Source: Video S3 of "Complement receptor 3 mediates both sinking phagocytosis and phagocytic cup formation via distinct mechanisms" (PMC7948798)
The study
The authors present human red blood cells coated with antibody, complement or both to resident peritoneal macrophages from wild-type or knockout mice, and use live 3D imaging to ask how Fcγ receptors and complement receptors handle these particles.

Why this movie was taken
It shows a wild-type macrophage with a red blood cell coated with IgM and complement C3b/iC3b. Fcγ receptors do not recognise IgM, so this coating tests complement receptors without them. The serum used for coating lacked C5, so the complement cascade could not proceed to lysis. Green: macrophage surface, labelled with Alexa Fluor 488 anti-F4/80 antibody. Red: red blood cell cytosol, loaded with pHrodo Red, which brightens as pH falls. Single view: a 3D reconstruction from spinning disk confocal z-stacks, 23 time points, 15 s apart (about 5.5 min); no clock is printed. White grid for scale; the small label appears to read 1 unit = 6.83 µm.

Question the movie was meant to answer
What do the macrophage surface and the red blood cell do over time when they are in contact, and does the red blood cell's position or shape change?

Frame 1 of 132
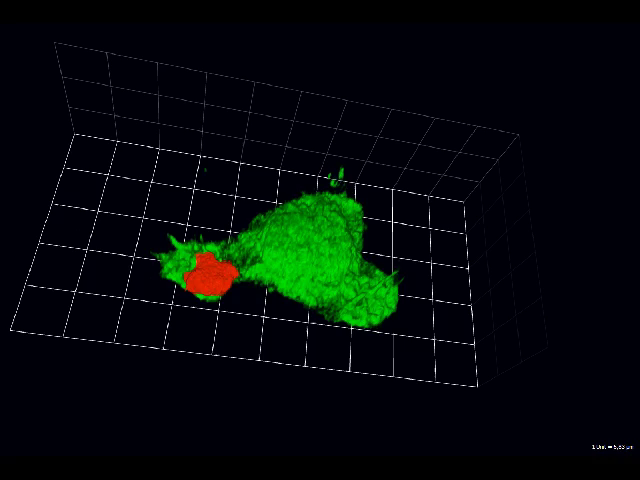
A resident peritoneal macrophage is holding a human red blood cell opsonised with IgM and C3b/iC3b, and the experiment asks what complement receptors can do with such a target by themselves. On these macrophages the likely receptors are CR3 (αMβ2 integrin), which binds iC3b, and CRIg, which binds C3b and iC3b and is found on F4/80-high peritoneal macrophages (PMC5728720). In earlier work, CR3 engagement linked the particle to actin through talin, and the target was classically described as sinking into the cell, whereas Fcγ receptors drive a rising phagocytic cup; more recent work also found Arp2/3-driven protrusions and cups in complement uptake (PMC7291270). The movie can therefore test whether the membrane climbs around the red cell, draws it inward or deforms it.

At the start, contact is already made but engulfment is not complete. F4/80 outlines a spread, elongated macrophage whose narrowed arm ends in a flattened, spiky pad, and the red cell lies against that pad, away from the bulky cell body. A thin F4/80-labelled lip shows along one edge of the target, but its near face has no labelled membrane over it; the hidden side could be cupped. The red cell is about 7 µm across, near normal size, and has a blunt knob. The knob could be early deformation by the macrophage or a leftover of crenation, since unattached red cells in other movies of this study are spiky. Its pHrodo signal mainly marks the cytosol here and is not evidence of acidification.

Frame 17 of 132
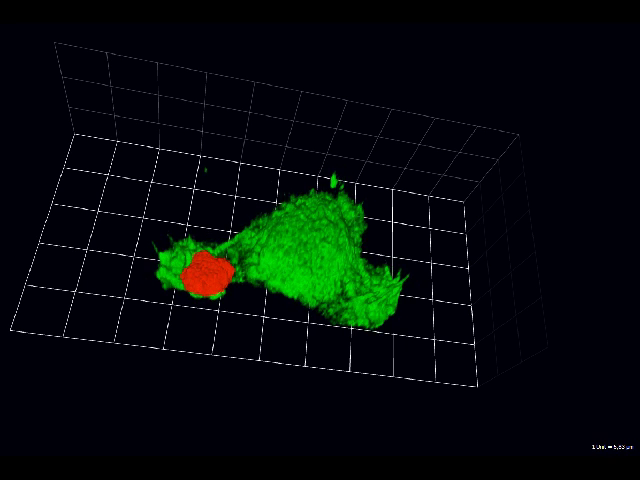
The macrophage keeps hold of the red cell and remodels its surface around the contact, but it neither encloses the target nor draws it toward the cell body. Over these roughly 30 s (two or three 15 s time points) the red cell stays within about half a micrometre of its starting place, its near face still bare of F4/80-labelled membrane. This argues against a fast cup closing over this side, while leaving slow sinking possible.

The red cell does change shape: its knob broadens and merges with the rest, giving a more compact, rounded outline. Its spectrin-supported membrane deforms easily, so receptor-bound macrophage membrane may be pushing or pulling on it, although a slight roll of the cell could look the same.

Meanwhile, the spikes on the pad rearrange and a ridge appears along the arm, running from the cell body toward the red cell. Actin probably drives both. Because spikes at the macrophage's opposite end also change, some of this activity is ordinary surface ruffling rather than a response to complement.

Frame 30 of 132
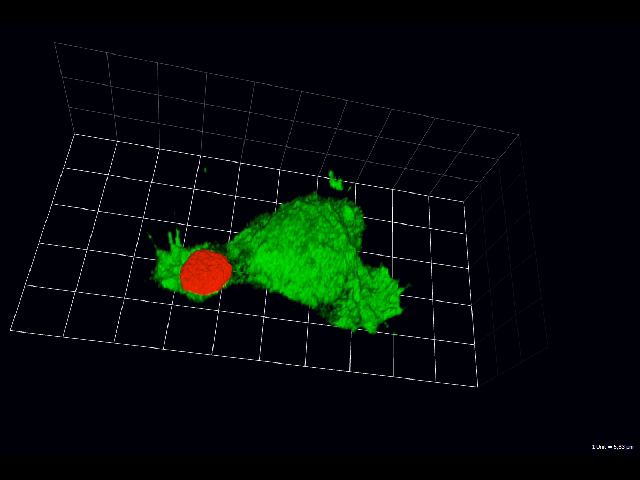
The macrophage still grips the red cell in place, and the red cell loses its remaining knob: over roughly 45 s its outline goes from lumpy to smooth and nearly round. The change is gradual, with little difference in apparent width. Receptor-bound macrophage membrane spreading under the hidden face could be tightening around this flexible target. In two other movies of this study with the same coating, on knockout macrophages, spiky red cells also became smooth while attached and before they were covered, so a simple roll is less likely here; mild swelling would still look similar. The retained pHrodo signal shows no sign of lysis, as expected without C5.

F4/80-labelled membrane hugs the edge of the red cell farthest from the pad's spikes as a thin lip, consistent with a shallow seat, but the lip does not advance over the exposed face. Nor does the red cell move toward the cell body.

The ridge along the arm breaks up, so it was a transient fold, not a lasting track pulling on the target. Finger-like protrusions, probably actin-filled, lengthen to about 3 µm from the pad but point away from the red cell. The opposite end also reshapes its spikes into ruffles, again suggesting general surface activity.

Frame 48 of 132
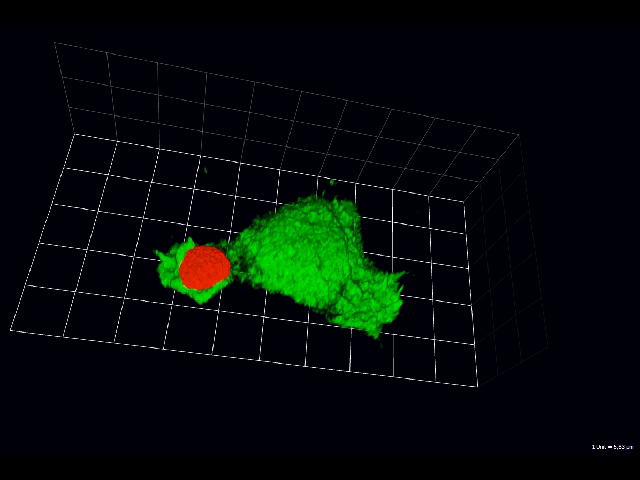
The macrophage now raises membrane beside the red cell, the first sign here of a forming cup. Over about 45 s, the thin F4/80-labelled lip becomes a wedge reaching roughly 2 µm beyond the target's edge. Its tip advances less than 1 µm, mainly in the first 15 s, and then holds; the later widening comes mostly from the red cell's edge moving away from it. By the end, a broader flap also stands against the target on the pad side. Meanwhile, the long fingers on the pad shorten early and give way to these sheet-like folds. Local actin assembly downstream of CR3 is a plausible cause, and such protrusions would fit active complement uptake better than pure sinking.

Neither fold yet covers the exposed face, so engulfment is incomplete and the folds could still be ruffles that withdraw, especially as the macrophage's far end keeps reshaping too.

The red cell stays compact, with slight flattening beside the wedge. It shifts about 0.7 µm away from the wedge, not toward the cell body, so membrane spreading underneath may be lifting or nudging it, though so small a shift is tentative.

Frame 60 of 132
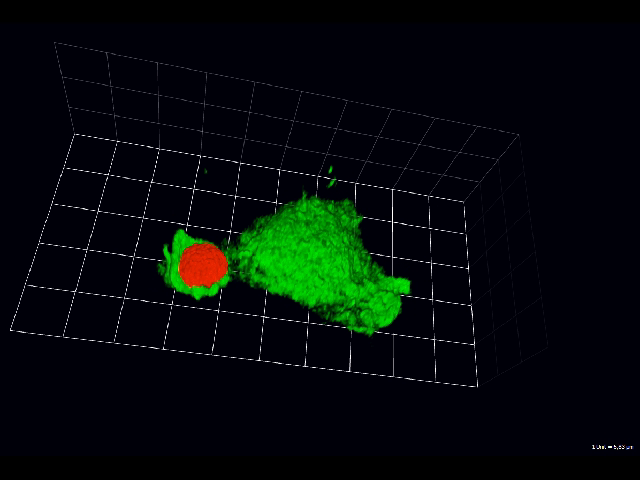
The macrophage reshapes the folds around the red cell into a more continuous collar, bringing the contact closer to a real cup. Over about 30 s, the flap on the pad side grows steadily into a tall, curved sheet that follows the target's outline, while the pad's remaining spikes give way to layered folds. The wedge on the opposite side shortens and broadens into a ragged rim, and by the end F4/80-labelled membrane seems to notch the red cell's edge there, perhaps starting to overlap it. Bonds between CR3 and iC3b could be holding actin-driven sheets against the target, so that they wrap it instead of waving freely.

Most of the exposed face is still bare. The red cell stays compact and shifts about another half micrometre away from the wedge side, not toward the cell body, so it is not visibly being drawn inward.

The macrophage's far end also swaps spikes for a smooth lobe and a blunt protrusion. Sheet formation is therefore not unique to the contact; its close fit to the target is the better evidence for engulfment.

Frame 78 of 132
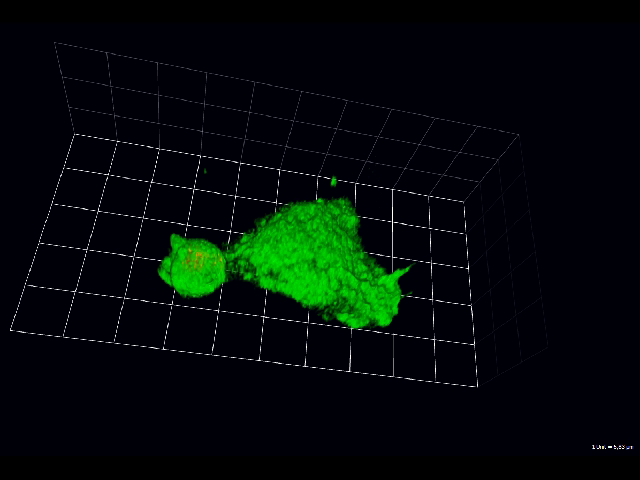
The macrophage now wraps the red cell, and it does so by extending membrane rather than pulling the target in. Over about 45 s, a sheet starts from the pad side, farthest from the cell body. It first overlaps only the target's edge, then crosses most of the exposed face within about one 15 s step, leaving a crescent of red cell nearest the body. By the end that too is covered.

The coat follows the round target closely, as expected if CR3-iC3b bonds zip an actin-driven sheet onto it. The red cell hardly moves and stays at the end of the narrow arm, which argues against sinking here. The earlier collar was therefore the base of a one-sided sheet, and nearly three minutes of slow remodelling preceded rapid closure.

The pHrodo signal is mostly hidden by F4/80-labelled membrane, so its dimming does not indicate lysis or a pH change. Remaining specks suggest a thin coat or tiny gaps; a sealed phagosome is not proven.

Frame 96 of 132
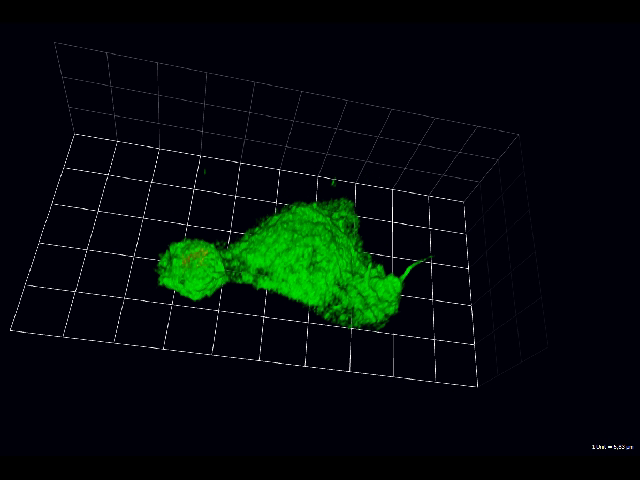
The macrophage keeps the red cell wrapped and tidies up the engulfment site, so the rapid sheet extension did not collapse back like an ordinary ruffle. Over about 45 s the pointed flap left on the pad side shrinks step by step and is gone by the end, probably because leftover membrane retracts or folds into the coat as actin is taken apart. The coat turns from smooth to lumpier, which suggests its surface is still remodelling.

The wrapped target remains at the end of the narrow arm, with no clear movement toward the cell body. Complement uptake here has therefore gone from wrapping to holding, without visible inward transport. A small patch of pHrodo signal still shows through without steadily brightening; it gives no evidence of acidification, and sealing remains unproven.

At the macrophage's far end, a spike lengthens early into a thin process about 6–7 µm long, then swings and bends. That mobility suggests a free filopodium rather than an anchored retraction fibre, unrelated to the target.

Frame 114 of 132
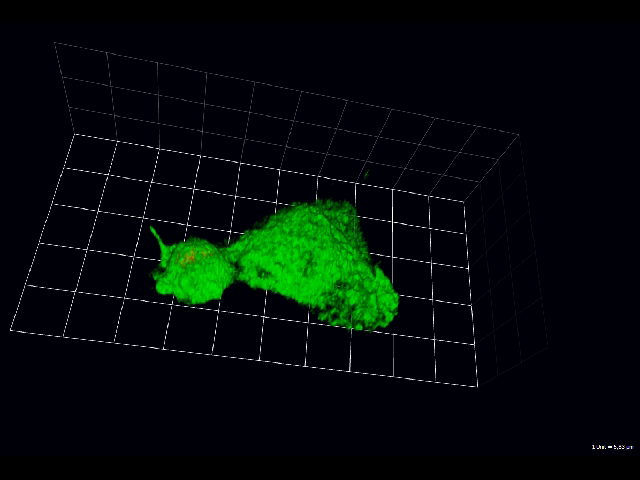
The macrophage holds the wrapped red cell while its surface returns to ordinary probing, so engulfment appears to have reached a plateau. Over about 45 s the F4/80-labelled coat stays closed over nearly the whole target but grows larger in outline: it broadens by roughly a micrometre toward the cell body and along the edge where the first wedge formed. The short neck therefore looks more pinched, and a small hole in its F4/80 label opens at about 4.5 min and mostly closes 15 s later. Membrane and cytoplasm are probably redistributing around the target. The red cell itself is hidden, so a small inward shift cannot be ruled out, but the whole bulge remains on the arm.

The engulfment site is not quiet: a stub appears on its outer side with faint F4/80-labelled specks in line ahead of it, and 15 s later a continuous thin process about 4 µm long stands there, pointing away from the target. It is probably a filopodium that was already partly extended but weakly labelled, suggesting actin there is again building free protrusions. The long process at the far end shortens early and gives way to small, transient spikes, supporting its reading as a free filopodium.

The pHrodo patch flickers in strength and shifts irregularly by a micrometre or two. It shows where the coat is thin rather than where the target lies, so neither acidification nor sealing is shown.

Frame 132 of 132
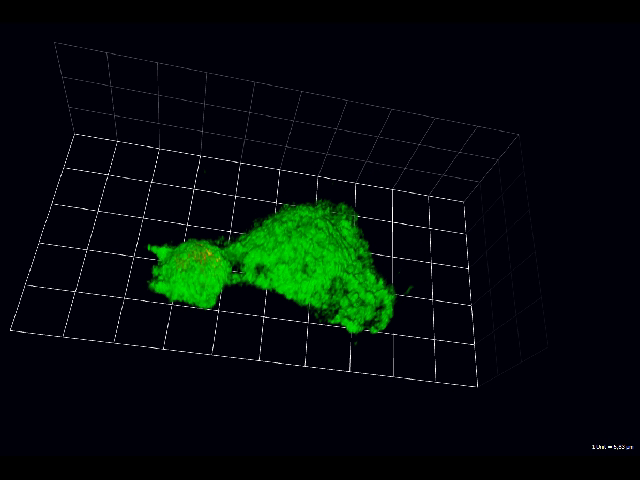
The macrophage ends the movie still holding the wrapped red cell at the end of its arm, with no visible transport into the cell body. The F4/80-labelled coat stays nearly closed, spreads slightly further and becomes more angular at the edge where the first wedge formed. The thin process on its outer side shortens stepwise to a stub, and a short spike near the neck appears and vanishes within about 30 s, so local actin probably keeps building and dismantling free protrusions.

A gap in the neck's F4/80 label reopens within the first 15 s and persists to the end, with labelled strands on either side. It is not a new kind of change: similar see-through patches appeared in the neck while the sheet was wrapping the target, had filled by 4 min, and showed again briefly at about 4.5 min. A thin neck with sparse, fluctuating F4/80 label is therefore a safer reading than an arm that is starting to split.

The visible pHrodo specks shift by about 2 µm toward the body at the last time point while the coat's edge facing the body stays put, which suggests changing coat coverage rather than movement or acidification. Overall, complement-coated target uptake here proceeded by a late, fast-wrapping sheet, with the red cell rounding early but never visibly sinking inward; phagosome sealing remains unproven.

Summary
The macrophage captures a C3b/iC3b-coated red cell, probably through CR3 and perhaps CRIg, and wraps it with a membrane sheet that actin presumably drives. At 0 min the red cell already sits on a spiky pad at the end of a narrow arm, with a thin F4/80-labelled lip at one edge and its near face bare. By about 1.2 min the red cell has gone from knobbed to nearly round, with little sign of a rising cup. From about 1.3 to 2.5 min the pad's spikes give way to folds, which join into a collar fitting the target. Between about 2.5 and 3.2 min a sheet from the pad side, farthest from the cell body, crosses the exposed face, mostly within one 15 s step. Leftover membrane is gone by 4 min. Until the end at 5.5 min the coat stays nearly closed and spreads somewhat, thin processes come and go, and the wrapped target remains on the arm. The pHrodo signal shows neither clear lysis nor acidification.

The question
The movie answers it partly. The macrophage surface answer is clear: membrane extends around the red cell (collar at frame 60, sheet by 78, coat at 96) and stays there through 132. The red cell's position changes little: it shifts about 2 µm in small steps before wrapping (frames 1–60), not toward the cell body, so visible sinking did not precede engulfment. Its outline rounds (frames 1–30); the same smoothing of attached red cells in other movies of this study favours a real shape change over a roll, but a single view cannot prove it. After frame 78 the coat hides its shape and exact position. Hidden-side contact, phagosome sealing and later inward transport remain unresolved, and this is one cell.

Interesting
1. *Slow start, fast closure.* At least 2.5 min of remodelling precedes a rapid sheet; contact began before the recording, so the true delay is unknown. In another movie of this study, a red cell with the same coating on a macrophage lacking FcR γ-chain and DAP12 was also covered within about 45 s after a longer contact, so fast closure may be general. Receptor clustering or integrin activation may have to reach a threshold, but that cause is a guess. Test: image actin and talin reporters from first contact across many events while varying iC3b density or blocking CR3.

2. *Red cell rounding before wrapping.* Macrophage forces may deform the target, or it may swell or roll. In two other movies with this coating, on knockout macrophages, spiky red cells became smooth while attached, before coverage. Fairly sure of the shape change, unsure of its cause. Test: label the red cell membrane, measure volume and orientation, and compare unattached coated cells and stiffened red cells with and without actin inhibition.

3. *Engulfment far from the cell body, on a neck with fluctuating label.* The arm may act as an independent phagocytic site. Its neck becomes see-through during wrapping (about 3–3.75 min), fills by 4 min, and shows a gap again at about 4.5 min and from 5 min to the end. Membrane may shift between neck and coat, or F4/80 may simply be sparse there; splitting is not shown. Test: use a cytosolic dye and a second membrane label, with longer imaging to see whether the target moves inward.

